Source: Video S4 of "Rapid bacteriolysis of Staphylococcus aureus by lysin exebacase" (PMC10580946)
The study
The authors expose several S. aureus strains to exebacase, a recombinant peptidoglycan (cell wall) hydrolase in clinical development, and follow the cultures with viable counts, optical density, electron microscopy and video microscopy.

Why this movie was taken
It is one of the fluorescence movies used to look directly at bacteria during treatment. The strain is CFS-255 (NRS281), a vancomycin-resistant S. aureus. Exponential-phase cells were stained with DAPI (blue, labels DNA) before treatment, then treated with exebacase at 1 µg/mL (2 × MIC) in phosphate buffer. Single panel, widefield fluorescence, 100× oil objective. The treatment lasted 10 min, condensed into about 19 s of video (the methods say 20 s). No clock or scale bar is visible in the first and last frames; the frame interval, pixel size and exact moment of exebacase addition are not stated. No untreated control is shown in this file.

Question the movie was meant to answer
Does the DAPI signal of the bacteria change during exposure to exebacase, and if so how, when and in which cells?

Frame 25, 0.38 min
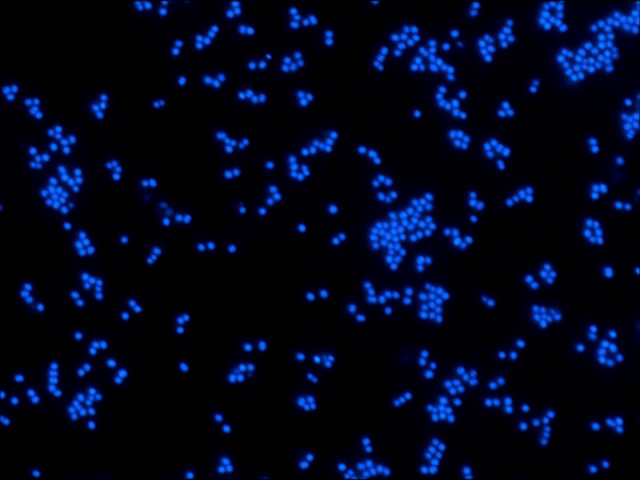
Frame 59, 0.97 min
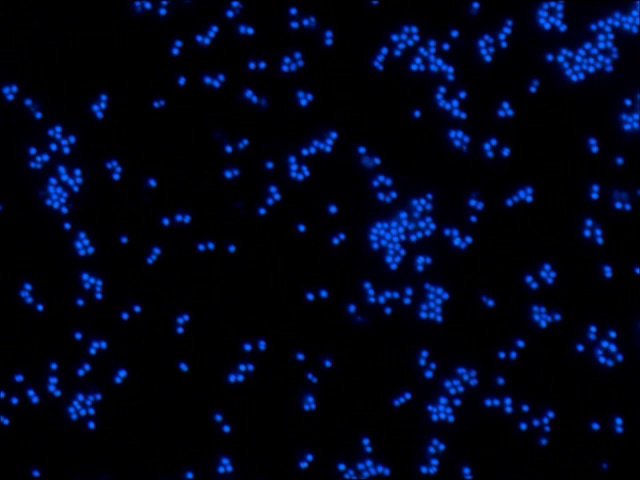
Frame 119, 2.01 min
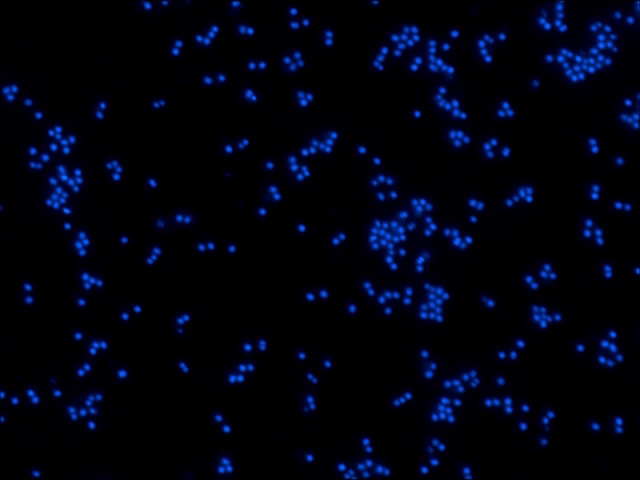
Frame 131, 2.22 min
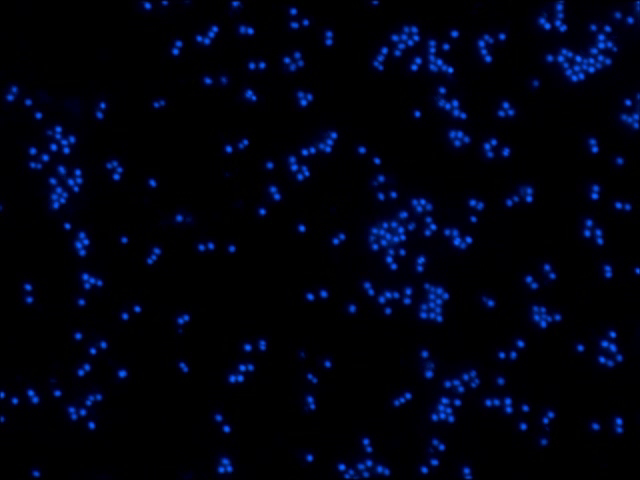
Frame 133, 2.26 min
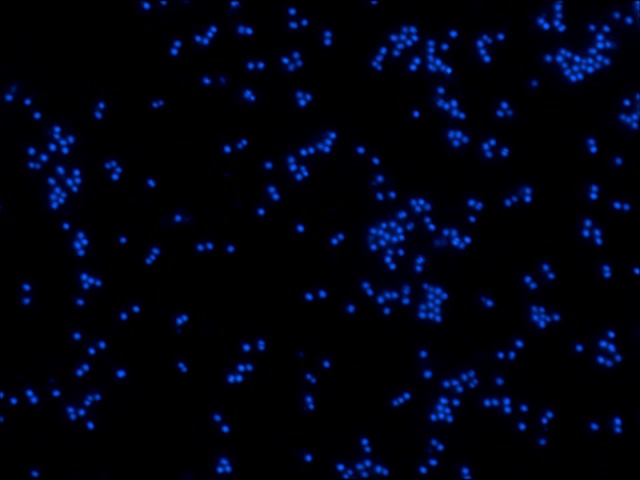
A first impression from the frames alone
Two-stage DNA loss: a coccus dims early, holds a partial signal for about two minutes, and outlasts its brighter sister. Frames: both members are compact and bright at 0.28-0.38 min. By 0.56 min the upper one is clearly dimmer while its sister stays bright. The dim cell keeps this reduced signal in place through 1.13, 1.42 and 1.70 min. The bright sister shrinks at 1.70 min and is gone by 2.00 min. The dim cell is still there at 2.57 min, becomes hazy at 2.85 min and is nearly gone by 3.02 min. Inference: a first limited breach may lower turgor and so delay final rupture, or let the envelope hold part of the chromosome for minutes. This does not fit a picture of one catastrophic burst per cell, and it means damage order and final DNA-loss order can be reversed between sisters.

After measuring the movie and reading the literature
The dim coccus was dim from the start
A staphylococcus that seemed to lose part of its DNA signal early and hold the rest was already dimmer than its neighbour in the first frame, faded at the common rate, and then lost its signal in one event; the apparent early drop comes from near-saturation of the brighter cells.

The first reader described two neighbouring cocci: one loses part of its DNA signal early, holds the rest for two minutes and outlasts its brighter sister. What cannot be tested comes first. The movie has no membrane dye, no phase image of these cells and no untreated control, and the moment of lysin addition is not given. So the proposed breach and turgor loss are untested, and the claim rests on one pair.

The order of loss is real. The brighter cell contracts and bursts at frames 97-103. The dimmer one stays compact until about frame 158, then becomes a haze that fades over some 20 frames.

The early loss is not real. The upper cell is already dimmer in frame 3, and between 0.38 and 0.56 min its signal only slopes smoothly. The relative fall appears in blue, which is near its ceiling in bright cells at the start. In green the upper cell stays at 0.58-0.60 of the survivors' level over frames 3-67. The 9 initially dimmest cells show the same split, median change 0.98 in green and 0.84 in blue.

Because either colour could be distorted, I fitted the intensity scale from 350 other cells. The upper cell's change was -0.024 beyond shared fading, well inside the 5-95% range of -0.128 to 0.145. With 99 survivors as the standard it came out at +0.104, at the upper edge. A planted 10% loss in green would stand out in 98% of cells, a 5% loss in 45%.

Against this reading stands a green dip of about 10% at frames 95-140, around the sister's burst, which recovers. Changing overlap is my inference.

Do other cells pause at an intermediate level? Of 436 cells lost, none shows an abrupt fall followed by a flat level for 35 frames; 4 pass at 20 frames and 11 at 14. The test recovers most planted plateaus, but only about three quarters at 0.70. One of the 4 looks like a clear brief two-step loss; two daughters lysing in turn would explain it.

Dimness does not go with longer survival: in 18 of 56 nearest pairs the dimmer outlasted the brighter.

The source paper reports rapid population loss of DAPI and proposes forceful ejection of the nucleoid; it shows no single-cell stages in the text I read. Bacillus cells can release DNA through wall holes while structurally intact, so graded release remains possible in general. This pair is not evidence for it. Why the cell starts dim is open.

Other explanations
1. Early partial breach with retained chromosome (first reader): predicts an early extra loss. None found in green or in the fitted scale. About 3%. A breach before frame 3 cannot be excluded, since the moment of lysin addition is not given.
2. Defocus: the upper cell is broader than its sister (sigma about 2.9 vs 2.5-2.7) but typical for 119 isolated cells (median 2.92, 5-95% 2.52-3.43). Static defocus may add to the low starting level (about 20%); progressive defocus in frames 3-87 is not supported, as sigma stays 2.84-2.97.
3. Faster bleaching of this cell: not seen.
4. Overlapping second cell: one compact spot remains in place after the sister is gone; unlikely, not excluded.
5. Dim cells protected: in 56 mutual nearest pairs differing in green (>0.1) and loss time (>10 frames), the dimmer outlasts the brighter in 18 of 56 (p=0.010, opposite direction). Nearest pairs are not proven sisters.

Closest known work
Nearest opened: PMC10580946 (source): the same movie; population loss of DAPI and proposed forceful ejection; no single-cell stages.
PMC5589764 (opened): B. subtilis with an induced prophage endolysin releases DNA and vesicles from initially intact cells through wall holes, leaving ghosts. Same: non-explosive release in a Gram-positive. Different: species, enzyme made inside the cell, no partial-DNA plateau or sister order in passages read.
PMC8372035 (opened): E. coli under beta-lactams bulges, swells for minutes, then lyses; staged, but not DNA loss.
PMC6760813 (opened): S. aureus clpX mutant, premature splitting and lysis of daughters.
PMC10336097 (opened): B. subtilis, phase paling uncoupled from shape change.
Search abstracts only: PMC4834629, explosive lysis; PMC7871415, bleach correction.
Left as new: nothing for this pair. Six searches found no report of the claimed sister pattern.

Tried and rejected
A fixed 5x5 maximum gave 53 of 333 'plateaus' of >=35 frames; rejected because neighbours' light sets a floor near blue 70. Replaced by tracking a local maximum with a prominence test. On that track 16 non-survivors spend >=35 frames at 0.3-0.75 of survivors; 14 of these began dim or below 0.95, and the two that began bright were still decaying.
A step detector (fall >0.2, then flat) found 0 of 436 at >=35 frames, 4 at >=20, 11 at >=14. Injected plateaus at 0.58 were recovered in 96-99 of 99, at 0.45 in 94-97, but at 0.70 only in 75-76 of 99; false hits in survivors 0. It is weaker for shallow plateaus and does not test slow losses.
The target's green is slightly low for its blue in some bins (70.2 vs 73.6 at blue 200-209), so the channels are not a perfect common colour curve. Two-Gaussian fits after frame 103 are unreliable for the vanished sister.
Not run, not possible: membrane dye, phase contrast of this cell, untreated control.

